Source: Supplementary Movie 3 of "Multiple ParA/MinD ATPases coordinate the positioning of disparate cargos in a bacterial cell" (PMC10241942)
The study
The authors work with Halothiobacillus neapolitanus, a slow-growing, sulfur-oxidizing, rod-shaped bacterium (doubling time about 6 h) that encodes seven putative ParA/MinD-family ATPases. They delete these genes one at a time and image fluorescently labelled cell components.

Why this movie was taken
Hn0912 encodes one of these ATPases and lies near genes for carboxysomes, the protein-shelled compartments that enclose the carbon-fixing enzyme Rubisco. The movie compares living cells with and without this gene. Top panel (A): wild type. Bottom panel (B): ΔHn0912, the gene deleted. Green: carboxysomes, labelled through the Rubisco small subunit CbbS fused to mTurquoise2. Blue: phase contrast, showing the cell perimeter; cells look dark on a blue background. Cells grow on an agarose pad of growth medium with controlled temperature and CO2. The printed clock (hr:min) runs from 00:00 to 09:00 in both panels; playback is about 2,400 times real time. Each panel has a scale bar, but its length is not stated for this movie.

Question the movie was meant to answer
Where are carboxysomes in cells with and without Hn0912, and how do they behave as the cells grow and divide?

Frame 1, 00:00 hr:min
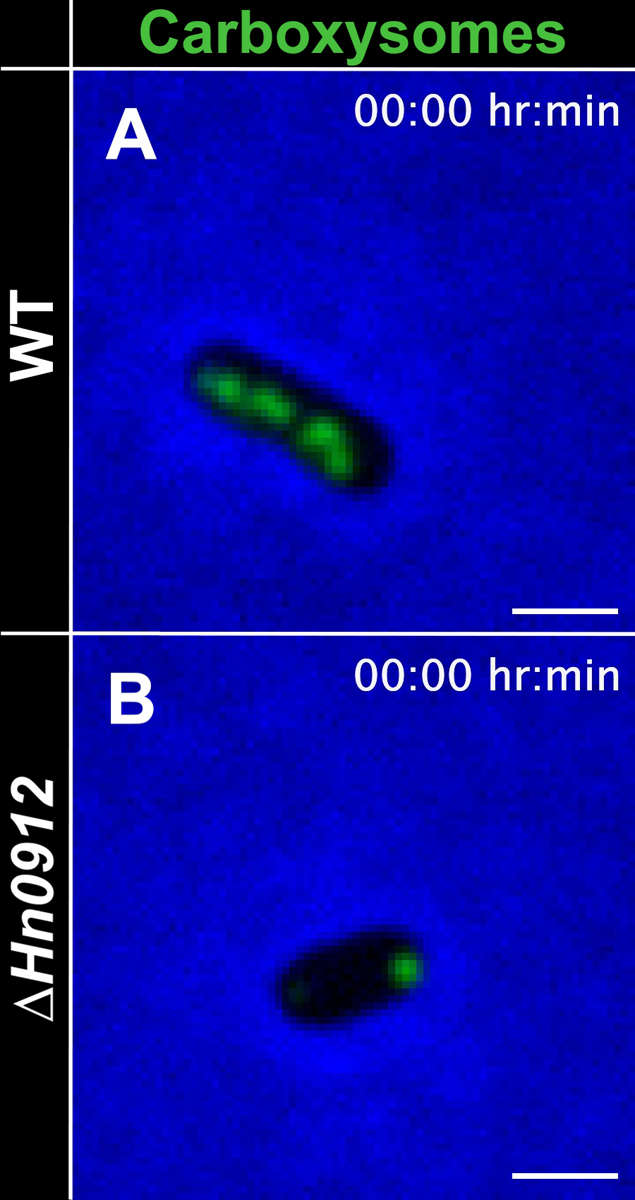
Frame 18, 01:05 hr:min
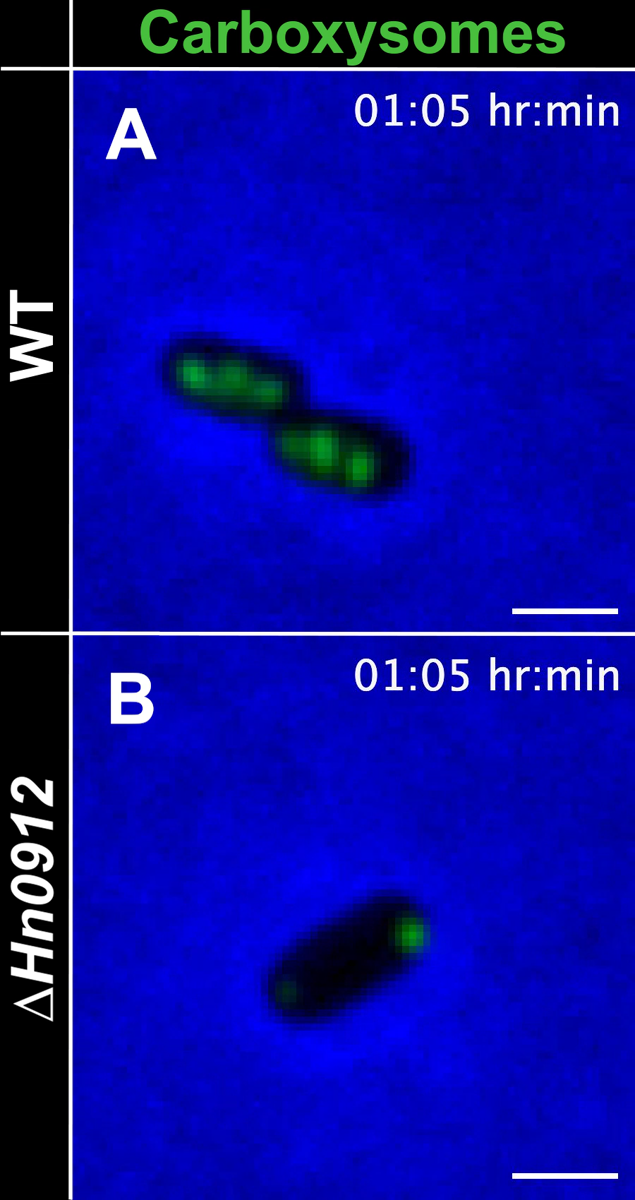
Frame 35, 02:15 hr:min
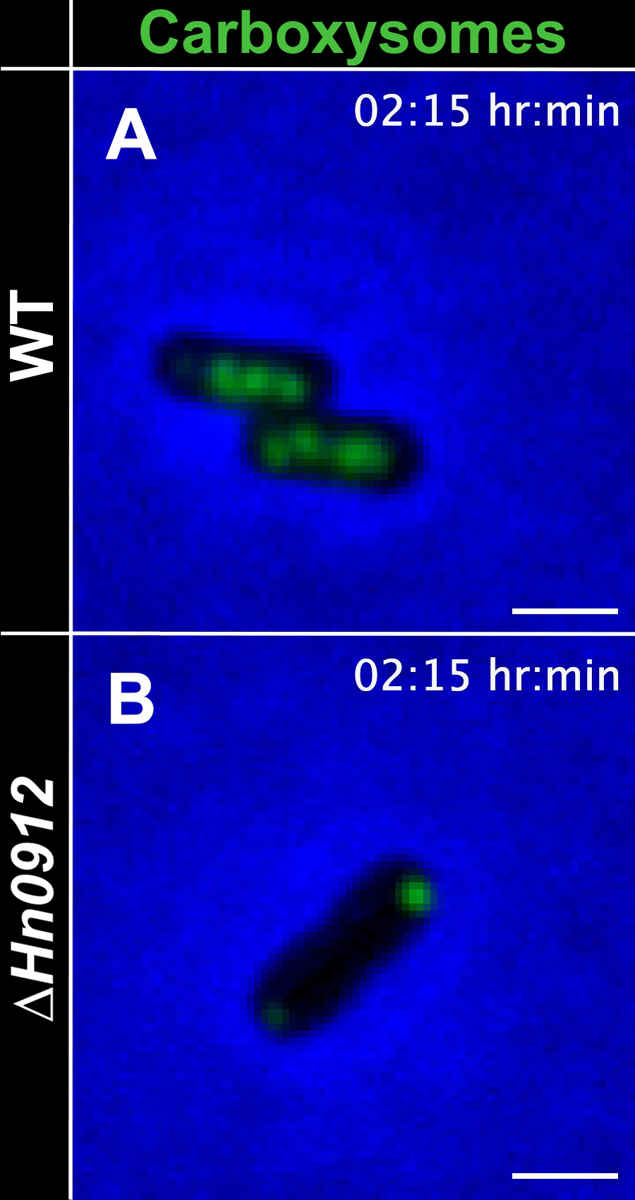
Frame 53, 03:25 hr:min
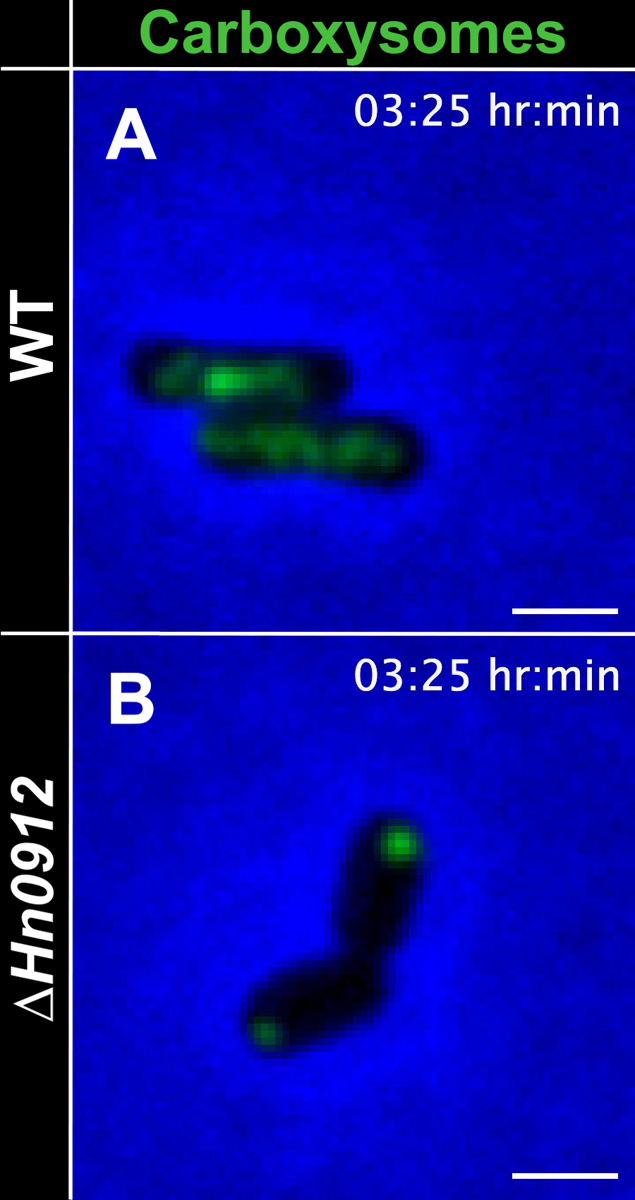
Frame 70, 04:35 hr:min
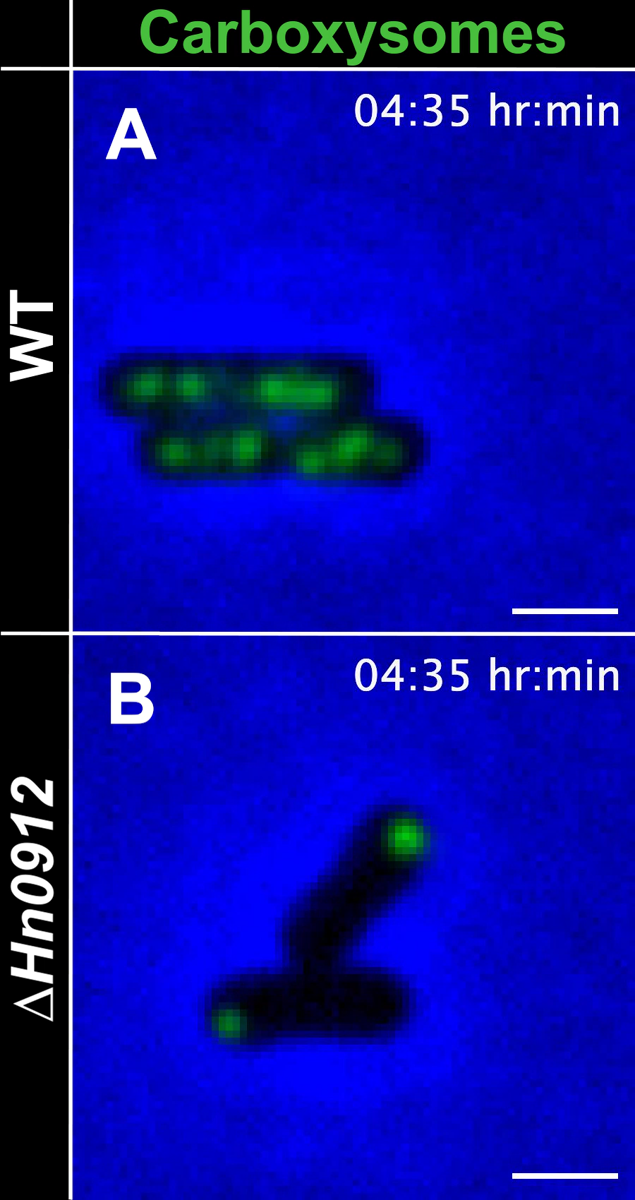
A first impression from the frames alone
Mutant cells seem to hold much less visible CbbS overall, beyond having it in the wrong place. Seen: at 00:00 the wild-type cell has several partly merged foci, each about as bright as the mutant's single main focus. The mutant adds only a trace at its other pole. At 09:00 every wild-type cell holds several foci, while about eight mutant cells share one bright, one moderate and a few faint foci. Established: gathering all carboxysomes into one sub-resolution spot should make that spot far brighter than an ordinary wild-type focus. Inference: the displayed content looks too small for simple relocation. Losing Hn0912 may lower carboxysome assembly or CbbS level, or this founder may descend from cells that had already inherited little. Different display scaling, clipping, fluorophore self-quenching or out-of-focus clumps could mimic a deficit.

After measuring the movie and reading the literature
Mutant shows less Rubisco signal, but scale unknown
In one filmed family of bacteria lacking a carboxysome-positioning gene, displayed Rubisco signal per cell area stays about four to five times lower than in one normal family for nine hours, but the two panels cannot be shown to share a brightness scale, so a real loss of Rubisco is not established.

The deciding test, raw CbbS integrated at matched exposure over many cells, cannot be run on this movie. It compares one mutant lineage with one wild-type lineage in a processed composite. What follows concerns displayed signal.

Seen: green per cell area is 50-62 units in wild type and about 12-13 in the mutant at the start and end. The ratio exceeds 3 in 136 of 136 frames and 4 in 108, whatever the cell mask. Clipping does not explain it: the mutant panel has no saturated pixel before frame 99.

If the founder had merely inherited few carboxysomes, normal synthesis should restore content. Mutant area rises sixfold yet signal per area stays flat; signal added per area added is about 5.4 times lower. A persistently low lineage remains possible. A large hidden diffuse pool is unlikely: the inner flank of the polar focus exceeds the outer by 2.7 +/- 3.8 units over 39 frames of one cell, whereas simulating the roughly 38 hidden units required gives 13.4. A pool of 5 to 10 units is not firmly excluded.

A constant ratio is also what separate brightness scaling would give. In Movie 5, three of three strains that keep McdA together range from 22 to 134 units per area, and one ΔparA lineage changes almost fourfold. Panel brightness therefore does not report strain content. Both stacks reach 255, which fits separate scaling only weakly, and the Methods passages I read give no display range.

Against my reading: the mutant's 12 is lower than every Movie 5 value; its brightest foci stand to wild-type foci roughly as in the paper's population data; and its total is about twice as noisy between frames, as a dimmer signal on one scale would be, though flickering foci would do the same.

Supplementary Fig. 4, with n=1819 and n=2255, shows fewer but brighter foci, median roughly 0.9 against 0.6 by eye. The product suggests a deficit of perhaps 1.2-2-fold, loosely, because '3+ foci' is open-ended. The paper never totals CbbS per cell in what I read; Fig. 5 does not include this mutant.

The nearest opened paper reports the opposite in Synechococcus: Rubisco rises 3-6-fold at 30 C. A fourfold weaker reporter in mcdAB double-deletion lines was blamed on promoter read-through. The closest earlier H. neapolitanus paper was unreadable.

Conclusion: the displayed deficit is confirmed in this lineage. Its cause, and whether the strain holds less CbbS, remain untested.

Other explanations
1. True strain-level reduction of CbbS or assembled carboxysomes of twofold or more: about 25%. For: constant ratio; displayed signal added per area 5.4 times lower; shared-scale hints above; growth in 5% CO2 could tolerate low Rubisco. Against: Supp. Fig. 4d,e implies less; mutant area grows at least as fast (doubling 3.4 against 4.1 h, a check, approximate masks); Rubisco rises in the cyanobacterial mutants. Untested: raw content, immunoblot. 
2. Founder inherited little, as sole cause: about 5%. It predicts recovery; signal per area stays 9-14 over sixfold area growth. A persistently low lineage is not excluded and belongs to the best explanation. 
3. Diffuse CbbS hidden below the display floor: about 5%. Inward minus outward flank of the main polar focus is 2.7 +/- 3.8 units (39 frames, one cell). Positive control: simulating a hidden pool plus equal floor gives 4.9, 6.7, 9.6 and 13.4 for pools of 5, 10, 20 and 38 units added to the existing image. So the method would see the roughly 38 units needed; a pool of about 5 could be present and 10 is not firmly excluded. The small positive asymmetry is slightly in this rival's favour. x12 gain shows no cytoplasm. 
4. Clipping: rejected early, minor late. 
5. Self-quenching or out-of-focus clumps: about 5%, not testable here. Foci are compact and grow brighter; quenching inside each carboxysome should be alike in both strains (inference).

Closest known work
Nearest: PMC8406218 (opened): Synechococcus mcdA, mcdB and mcdAB mutants have 3-6-fold MORE Rubisco by immunoblot at 30 C in 2% CO2, not different at 40 C. Same system and a direct content measure; opposite direction, other organism. 
PMC6328274 (opened): Synechococcus lines lacking both mcdA and mcdB had a roughly fourfold weaker Rubisco reporter, attributed to likely promoter read-through. Same direction and size; double mutant, other reporter, ascribed to construction. 
PMC12204374 (opened): H. neapolitanus mcdB mutants, same CbbS-mTQ reporter; polar high-intensity foci, time-lapse, delayed growth; no total content in passages read. 
PMC11321042 (opened): mcdB tryptophan mutants in both organisms, high-intensity aggregates; no total content in passages read. 
PMC8262871 (opened): review, carboxysomes still self-assemble without McdA or McdB. 
MacCready 2021 on H. neapolitanus: the id I tried from memory was not in the open collection, so content data there cannot be excluded. 
Left as new: only an uncalibrated displayed deficit in one ΔHn0912 lineage; a strain-level reduction would be new if shown.

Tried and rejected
First integration included panel text (a constant WT maximum of 222 gave it away); redone with annotation masks. The value 242 in mutant focus lists and its fixed-position profiles are the panel letter and are discarded. Gaussian tail fits give only floor minus diffuse signal, from about -5 to 9 units, and cannot separate the two, so flank asymmetry was used and then given a simulated positive control. A check's whole-panel totals still carry some annotation, so its founder fractions are not used. Frame-to-frame noise was tried as a scale test but is confounded by focus flicker; it leans against my reading. Per-cell integration was not attempted because late WT cells touch.

